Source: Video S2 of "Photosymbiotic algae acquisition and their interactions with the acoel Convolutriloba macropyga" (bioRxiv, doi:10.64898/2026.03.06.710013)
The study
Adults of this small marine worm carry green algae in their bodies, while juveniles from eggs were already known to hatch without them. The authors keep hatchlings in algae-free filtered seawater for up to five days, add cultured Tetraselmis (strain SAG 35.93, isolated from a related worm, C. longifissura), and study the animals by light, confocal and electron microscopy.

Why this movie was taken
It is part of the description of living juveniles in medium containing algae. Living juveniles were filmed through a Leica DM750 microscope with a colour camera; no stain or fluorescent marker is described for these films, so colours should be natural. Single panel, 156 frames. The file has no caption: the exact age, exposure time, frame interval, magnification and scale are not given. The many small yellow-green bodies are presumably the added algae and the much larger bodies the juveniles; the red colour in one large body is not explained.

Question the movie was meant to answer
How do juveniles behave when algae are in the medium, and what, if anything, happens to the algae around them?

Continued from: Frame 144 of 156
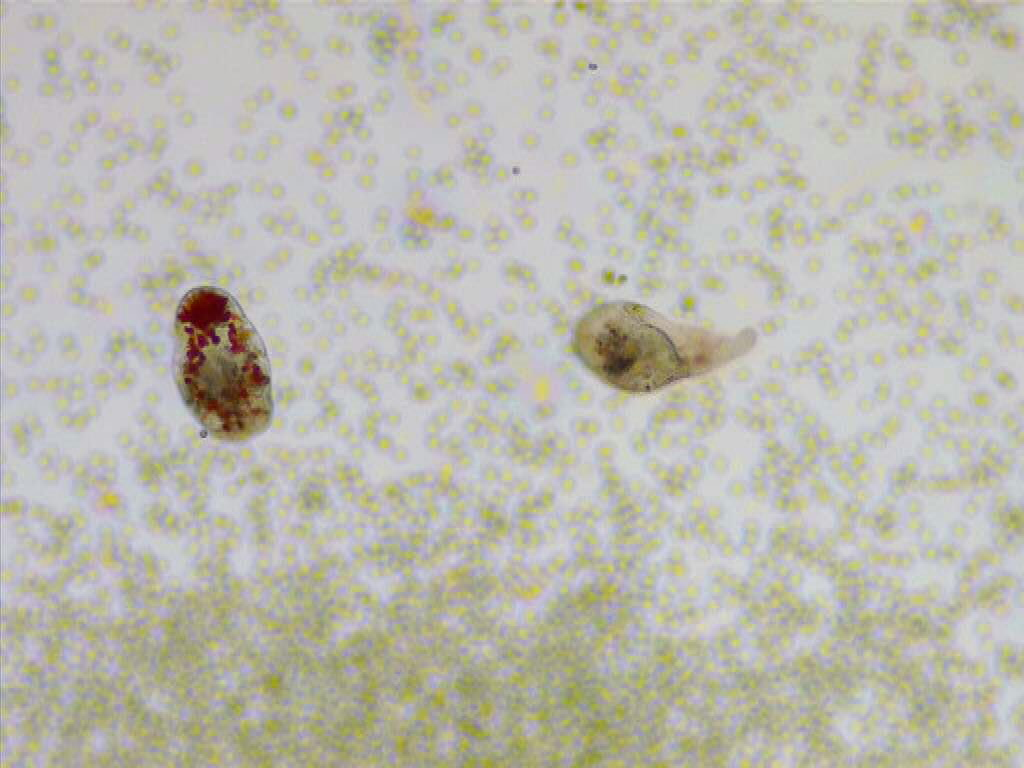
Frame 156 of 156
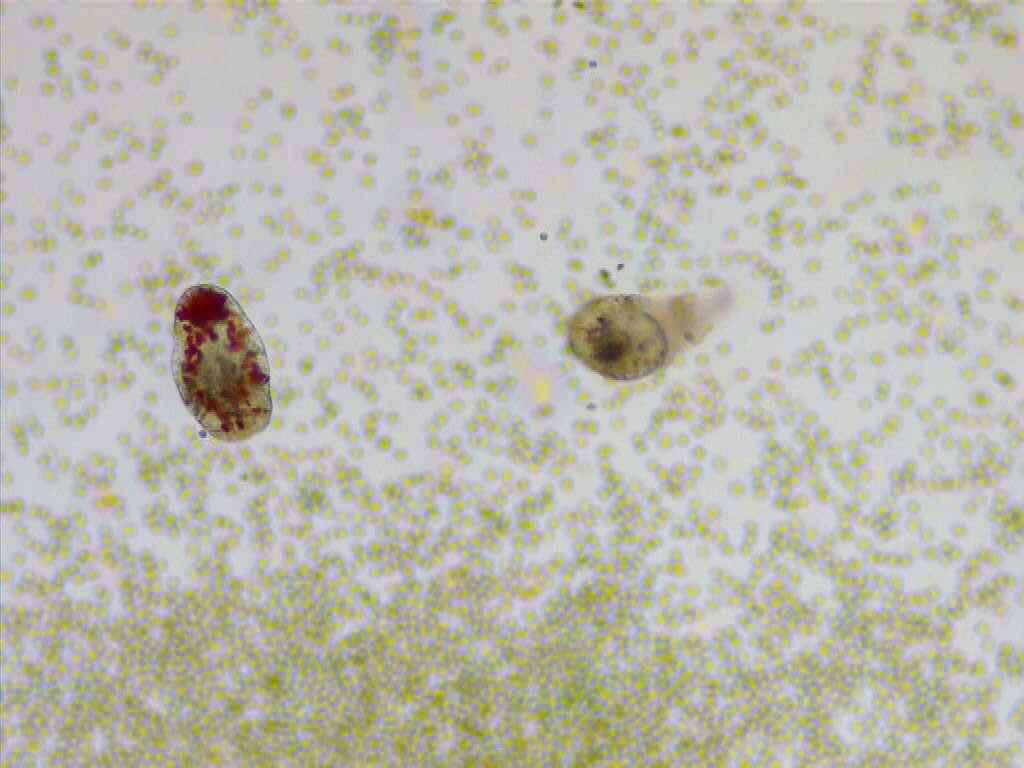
The active juvenile rounds up its front while its tail swings away from the lawn side and blurs further, partly because the focus moves toward the lawn; the tail is therefore probably raised off that plane. The crease becomes the convex rear rim of a compact lobe, which now shuts off the front almost completely from the paler tail. Body-wall muscles are probably deepening the fold, most of it early, after which the lobe holds its shape and the tail keeps swinging.

Cilia evidently keep beating, because one particle approaches the head from open water and another from the lawn side, both faster as they near it. An oval body appears behind the lobe in mid-interval and shifts with the tail. It could be the particle lost at the head earlier, swept past rather than swallowed, but its path is hidden.

The lawn sharpens through refocusing and its cells keep their places, as settled algae would. The pigmented juvenile stays put. The film thus ends with a juvenile that stirs, draws in and displaces suspended cells, without demonstrated uptake.

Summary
The juveniles hatch without algae and must get them from outside. Times are frame numbers because the frame interval is unknown. The active juvenile probably uses body-wall muscles to shape and steer its body, and epidermal cilia, not resolved here, to move itself and the surrounding water. It starts folded and unfolds with a swing by frames 21–25, then swims broad end first. From about frame 26 it turns the opposite way and keeps to that direction, about 1.4 turns by frame 144, with a concave inner flank and a hooked tail. It slows in steps: about 9 degrees per frame up to frame 54, 3 by frames 54–71 and 1 between frames 84 and 104, while suspended bodies stream toward its head, which suggests ciliary pumping. A crease crosses its trunk briefly around frame 100. It pivots by frame 117, folds again by frame 144, and ends as a compact lobe with its tail out of focus, about one body length from its start. The heavily pigmented juvenile neither swims nor changes shape. The dense algal lawn keeps its place. Within about one body length of the active worm, roughly a quarter of the sparser algal patches have shifted by the end, and almost none farther away.

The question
The movie answers this partly. One juvenile bends, circles and folds among the algae while the other stays put, so no single behaviour represents both. Suspended bodies, some plausibly algae, are pushed aside, drawn toward the head and sometimes carried back along the body. A greenish particle meets the worm and separates by frame 31, and frames 84–117 best show inflow and backwash. The authors' own description is that circling amasses algae on the ventral side, where the mouth is. A companion film shows this outcome plainly: a folded, turning juvenile carries a clump of algae in its concavity. Here no such clump is carried, although single bodies ride at the inner flank and head edge for ten frames or more. The mouth lies mid-ventrally (PMC13650328), so bodies lost at the head in frames 84–104 and 127–144 were more probably covered or defocused than swallowed at that point. Uptake is neither shown nor excluded. Without an algae-free comparison, the movie cannot show that algae caused this behaviour.

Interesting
The active juvenile keeps the same turning direction through more than a full circle, after an opposite swing while unfolding. This could be local search, a left–right bias or confinement near a surface; the early opposite swing shows that it can turn both ways. The turning is clear, but its cause is not. Tracking many juveniles with and without algae, in deep and shallow chambers, would separate these.

A yellow-green spot about the size of an alga holds one place at the active worm's inner flank from about frame 113 to 148 while the body turns through more than 80 degrees, over ground that was empty before. It is therefore carried by the worm, but it is yellower than the free algae, so it could be a trapped or swallowed alga or a pigmented inclusion. Chlorophyll fluorescence in confocal sections would decide.

A particle creeps along the still, pigmented juvenile's flank, mostly before frame 84, away from the pigment-packed end that is probably its tail. Backward-beating cilia should carry it the other way, so algal movement, a local eddy or a wrong guess about which end is the tail are all possible. I am confident of the shift and unsure of its cause. High-speed imaging of cilia with inert beads would test it.

